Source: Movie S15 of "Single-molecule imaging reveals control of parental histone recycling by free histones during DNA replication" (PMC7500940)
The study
The authors put fluorescent nucleosomes (recombinant Xenopus histones) on lambda DNA, tether the stretched DNA at both ends to glass in a flow cell, replicate it in nucleus-free Xenopus laevis egg extract, and use TIRF microscopy to follow single forks that meet nucleosomes.

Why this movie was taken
It is one of a set of example fork-nucleosome encounters. There are no cells: the field is a cropped view of one DNA molecule. Yellow is the labelled histone (H4-E63C with Alexa Fluor 647 in the neighbouring movies; this movie's own legend was not available). Red is Fen1-KikGR, a fusion protein that decorates replication bubbles, so it marks newly replicated DNA. The DNA itself is not stained. Both colours are shown together in one panel. The extract is apparently regular, not histone-depleted. Replication images were generally taken 1 min apart; exact start and end times are not known. Scale bar probably 2 µm, as in the neighbouring movies.

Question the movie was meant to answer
When a growing replication bubble reaches a labelled nucleosome, what happens over time to the histone signal and to the edge of the bubble?

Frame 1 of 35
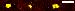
A single lambda DNA molecule, tethered at both ends and itself invisible, carries a few nucleosomes whose labelled histone makes each one a fixed landmark. In Xenopus egg extract, known biochemistry has MCM2-7 helicases loaded onto the DNA and then activated as CMG, so that two forks leave each origin in opposite directions. Fen1 normally trims Okazaki-fragment flaps; here Fen1-KikGR competes with the extract's own Fen1 and coats the nascent DNA (PMC8056035), so the ends of its tract mark the forks. A fork must unwrap about 147 bp of DNA from any histone octamer it meets. The parental histones may then be passed to a daughter strand behind the fork, be pushed ahead of it, be lost into the extract, or stall it. Extract histones are apparently present and could compete with the labelled ones for the new DNA.

At this point the molecule appears largely unreplicated. Two strong histone signals sit roughly 8 µm apart if the bar is 2 µm, and no Fen1 tract joins them. Between them lies a smaller, weaker histone spot, probably a site with fewer labelled nucleosomes. It looks paler than the others, but small dim spots lose their colour to the file's coarse colour detail, so this is no sign of Fen1 or of an origin there. The bright spots may each hold more than one nucleosome.

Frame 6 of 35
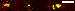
Replication has not visibly reached these nucleosomes: no Fen1 tract extends along the DNA, and the labelled histones stay close to their starting sites. Forks in Xenopus extract are usually modelled at about 0.5 kb per minute (PMC8394201), so an origin that had fired at the start should by now have made a clearly visible bubble. The lack of one means that origins on this stretch have not fired, or fired too recently for Fen1 to show. The middle spot brightens and fades without any Fen1 gathering on it, as expected of a dim nucleosome.

The histone signal next to the scale bar resolves into two spots about 0.8 µm apart, probably separate nucleosomes or small clusters at least 2 kb apart. It was already elongated at the start, and the spacing then holds, so tether fluctuation and fluorophore flicker explain this better than a fork pushing histones apart.

At the opposite end, the histone signal is weaker and more spread out than at the start. No Fen1 lies beside it, so this dimming happens without a fork and is probably flicker, bleaching or DNA movement.

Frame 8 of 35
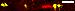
Replication has now started on the DNA just inside the two histone spots beside the scale bar. Fen1-KikGR is faint there in the first minute. By the second it forms a continuous tract about 1.9 µm long, probably several kilobases, that stops just short of the nearer histone. That is long for one origin growing for two minutes at usual extract fork speeds, so neighbouring origins may have fired and merged, or Fen1 may have loaded late onto DNA already copied. The leading fork probably sits within about a kilobase of the nucleosome. Both histone signals persist, so no loss or transfer has occurred yet.

The middle nucleosome lies well outside this tract. It shifts about 0.5 µm together with the far nucleosomes at the opposite end, keeping its spacing to them, so slack DNA moving explains this better than sliding. Those far histones are bright again with no Fen1 beside them, so part of their earlier dimming was reversible.

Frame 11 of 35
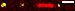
The replication bubble keeps growing, and the nearer of the two nucleosomes beside the scale bar loses its histone signal as the fork reaches it. Both histone spots are present a minute into the interval; by the next frame only the farther one remains, and the edge of the Fen1 tract now lies almost where the nearer one sat. No comparable histone signal appears inside the tract or builds up on its neighbour. That favours eviction into extract, where unlabelled histones could take over the new DNA, above transfer or long-range pushing. Chance bleaching or a deep flicker remains possible, although the signal stays absent for two frames and the histones at the opposite end stay bright. The surviving neighbour is dimmer.

The tract lengthens from about 1.9 to 2.8 µm, with both ends advancing, as expected of diverging forks. The middle spot's brief strong histone signal supports a nucleosome there. It moves away from the tract while still over 2 µm from it, so moving slack DNA explains this better than a fork pushing it.

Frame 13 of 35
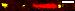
The fork copies past the site of the lost nucleosome and closes on its surviving neighbour. The Fen1 edge advances about 0.5 µm, leaving a gap near the optical resolution limit, so the fork may already be touching this nucleosome or still be up to a kilobase away. The histone signal dims and takes on more Fen1 for one frame, then brightens again almost in place, so no eviction or sustained pushing has occurred yet. That brightening is within its earlier flicker and does not show that it received its neighbour's histones.

No histone signal reappears where the first nucleosome sat, although Fen1 now covers that DNA. This strengthens loss over flicker, though bleaching remains possible.

The opposite fork advances too, and the tract grows from about 2.8 to 4 µm. That is roughly 1 kb per minute per fork if frames are a minute apart, fast for extract, so merging small bubbles may contribute. The middle nucleosome remains unreplicated, about 1.4 µm ahead.

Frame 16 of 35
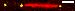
The two forks now behave differently. The one beside the scale-bar-side nucleosome nearly stops, while the opposite fork runs on. The Fen1 tract grows from about 4 to 5.6 µm, almost entirely toward the middle nucleosome, and most of this comes in the last two frames. Patchy Fen1 ahead of the edge precedes a continuous tract, so a small bubble may have merged or Fen1 may have loaded unevenly.

The slow edge advances under 0.2 µm, and its nucleosome keeps its histone signal and shifts about as little. That fits a fork stalled at the histones, though it could have paused for another reason. The shift is too small to show pushing.

The middle nucleosome moves about 0.4 µm away from the tract, mostly while the fork is still over 1 µm off, so slack DNA remains the better explanation. The fork is now within about 0.5 µm.

The far histones dim for three frames without Fen1 reaching them. Signal can therefore fall without a fork, which weakens my earlier use of them as a control against bleaching.

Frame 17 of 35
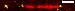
Neither fork makes clear progress in this interval, and each now sits beside a nucleosome that still has its histones. The fork facing the middle nucleosome has stopped its run with its edge about 0.4 µm from the centre of the histone spot. The opposite fork holds about the same distance from its own nucleosome, and at this resolution that can be contact. The middle nucleosome loses much of its histone signal, which could be part of an encounter, but this is within the spot's earlier flicker. One still frame cannot yet tell a stall from a short pause.

The far histones, the middle nucleosome and the edge near the scale bar all shift slightly the same way, by about 0.1 to 0.3 µm, and the tract stays near 5.6 µm, so slack DNA is moving as a unit. Fen1 thins along the tract, almost leaving a gap, but copied DNA cannot become uncopied. Fen1 has probably come off, or that DNA has moved away from the glass, where TIRF excites it less. A faint spot ahead of the middle nucleosome and another beside the edge near the scale bar, off the DNA axis, are each seen in only one frame, so neither shows histone transfer or release.

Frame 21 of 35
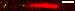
The fork stalled beside the scale-bar-side nucleosome may now have evicted its histones. The nucleosome stays close to the Fen1 edge for three frames and becomes strongly histone-bright in the last two, then its signal disappears in one step. The edge has not clearly crossed that site. No comparable histone signal appears along the tract or farther ahead, which favours loss over transfer or pushing. The far histones, with no fork near them, keep about the same weak signal across this step, so it is not a dimming of the whole field. Bleaching of this one spot or a deep flicker still needs ruling out by continued absence and Fen1 advance.

The opposite fork is also held, next to the middle nucleosome. Its edge never passes the point reached four minutes ago, after advancing nearly 0.4 µm per minute before that. The nucleosome could be the obstacle, although with both forks slow a shared cause is possible. Fen1 near this edge fades, returns and thins again, while the rest of the tract becomes denser. Copied DNA cannot be lost this way, so Fen1 is probably redistributing, or the DNA is changing height or compacting as extract histones assemble on it. The middle nucleosome brightens sharply for one frame, then dims without being overrun; its brief 0.2 µm approach to the fork and partial return fit DNA movement, not pushing.

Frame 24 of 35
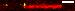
The fork held beside the middle nucleosome is still there, now in full contact with it, and the histones remain. Fen1 comes up beside them, thins for one frame, then meets them again, while their signal almost vanishes and returns very bright. The first Fen1 gain, about 1 µm in one frame, is too fast for copying, so Fen1 is mostly reloading on DNA already replicated. Measured from the far histones, the edge has gained only about 0.2 to 0.3 µm since it arrived here some eight minutes ago, which fits a fork stalled at the nucleosome. The histones stay about 3 µm from the far ones and last move toward the tract, so they are not being pushed. They sit slightly off the tract's axis, which could be DNA swing rather than release or transfer.

The other edge, which had stood beside the lost nucleosome, moves forward by about 0.5 µm, perhaps half of it beyond shared DNA movement, and now reaches about where that nucleosome sat. This fork may have resumed once the histones were gone. Only background-level specks appear at that site, and no histone signal has returned for three frames, so loss is better supported than a flicker.

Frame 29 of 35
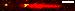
The fork that was stalled at the middle nucleosome has probably now copied through it, and labelled histones remain behind the fork. Fen1 is only faint beyond the histones for the first two frames, is clear there by the third, and finally covers roughly 1 µm of DNA on the unreplicated side while a strong histone signal sits within the tract. Over the same time the edge closes on the far histones by about 0.6 µm, so it has moved again after about ten minutes of near arrest. The signal nearly vanishes for one frame as Fen1 spreads past, then returns close by, so this was a dip rather than eviction. Stalling followed by local transfer to a daughter strand fits best, although this movie cannot show which strand, or how many histones moved. A small bubble firing beyond the nucleosome and merging with this one could give a similar pattern.

The histones end about 0.3 µm farther from the far ones, opposite to the fork's direction. That argues against pushing, and is small enough to be DNA movement.

The other edge gains no further ground in this interval, but for most of it lies about half a micrometre beyond its old stopping place and slightly past the lost nucleosome's site. It drops back only in the last frame, so a short restart after the histone loss still fits. The far histones brighten for several frames while no comparable signal returns at that site, which strengthens loss of that nucleosome.

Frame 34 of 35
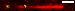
The labelled histones have stayed on DNA that the fork has copied, and the fork is leaving them behind. Fen1 flanks them on both sides throughout, and its leading edge closes on the far histones by about 0.6 µm. Over five minutes that is roughly a few hundred base pairs per minute, a usual speed for extract, so real copying probably contributes. The histones fade to weak specks for one frame, then return in place, now about 1.3 µm behind the edge. This strengthens local retention or transfer over pushing and eviction, though a separate small bubble merging from beyond could still give this pattern.

Spacing from these histones to the far ones falls back to about 3 µm, consistent with reversible DNA movement. Fen1 finally thins beside the retained histones, where it has probably come off copied DNA.

The opposite edge recovers from its one-frame dip, then holds about 0.3 µm past where the second nucleosome had sat. Its gain of about half a micrometre beyond its old stopping place has therefore lasted. Slow copying probably contributes, with Fen1 reloading and DNA movement possible. No histone signal returns there, consistent with loss before the fork went by.

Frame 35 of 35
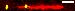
Neither fork makes clear progress in this last interval, and the labelled histones are still on replicated DNA. Fen1-KikGR fills back in beside them within one frame, joining the tract behind the histones to the stretch ahead. Reloading or DNA moving back toward the glass explains this better than copying, and it supports my reading that the earlier thinning was not a true gap. A weak mixed signal trails just behind the histones, but one frame cannot show that they are spreading.

The retained and far histones separate by about 0.3 µm, within earlier reversible DNA movement, so this is not pushing. The far histones are still about 1.7 µm ahead of the fork and were never tested.

The movie therefore ends with two probable outcomes. One fork lost a first nucleosome on arrival, stalled at a second until its histones vanished, then moved a short way past the site. The other stalled at the middle nucleosome for about ten minutes, then went through and left histones behind it. Bleaching could mimic loss, a merging bubble could mimic passage, and the daughter strand remains unknown.

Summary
Two forks leave a replication bubble on a tethered lambda DNA and meet labelled nucleosomes with different outcomes. Times assume one frame per minute. For about 5 min no bubble grows. A Fen1-KikGR tract then appears at 6-7 min beside the paired nucleosomes near the scale bar, either from merging origins or from late Fen1 loading. The bubble reaches about 2.8 µm by 10 min, when the nearer paired nucleosome has lost its histone signal, and about 5.6 µm by 15 min. The fork near the scale bar nearly stalls at the second nucleosome from about 12 min, and that histone signal disappears at about 20 min. Its edge then gains about 0.5 µm by 24 min, passes the site and holds. The opposite fork runs at nearly 0.4 µm per minute until it comes beside the middle nucleosome at about 15 min, and nearly stops there until about 25 min. It then moves on at about 0.2 µm per minute, leaving histones inside the tract. At the end the tract is about 7.5 µm long, with those histones about 1.5 µm behind its edge. The far histones are still on unreplicated DNA.

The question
The movie answers it partly. At the middle nucleosome, the edge stays beside the histones for about ten frames (16-26), passes them by frames 27-29, and histone signal remains inside the tract to frame 35. This favours stalling followed by local retention or transfer to a daughter strand, without sustained pushing. At the other fork, one histone signal disappears as the edge arrives (frames 8-11). The next stays beside a nearly stationary edge (frames 13-20), disappears at frame 21 and does not return as the edge moves just past its site, which favours stalling followed by loss. Bleaching could mimic loss, and a bubble merging from beyond could mimic passage. The receiving strand and histone number are not resolved.

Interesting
1. Two stalls beside nucleosomes end differently: one with loss of the histones, the other with their retention behind the fork. Free histones in the extract, local chaperone supply, nucleosome integrity or chance could decide the fate. I am moderately sure the outcomes differ, but three encounters prove no rule. Test: score many molecules, with bleaching controls on unreplicated DNA, in histone-depleted extract and after histone-chaperone depletion.

2. Both forks slow beside a labelled nucleosome, within a few minutes of each other, and move again later. One restarts within about three minutes of its histone signal going, the other without losing its own. The nucleosome could be the block, but unlabelled extract-assembled nucleosomes, a nearby tether or a shared change in the extract could also slow forks. The pauses are fairly certain, their cause is not. Test: compare pause times at labelled nucleosomes with those on bare DNA of the same molecules, with the DNA stained to locate its ends.

3. Fen1 thins and refills on copied DNA (frames 17-23, 34 and 35). It could be exchanging as flaps are processed or displaced by new chromatin, or the DNA could be moving in the TIRF field. Fluctuation is clear, exchange only possible. Test: photoconvert KikGR on the tract and follow its turnover, with labelled nucleotides marking copied DNA independently.

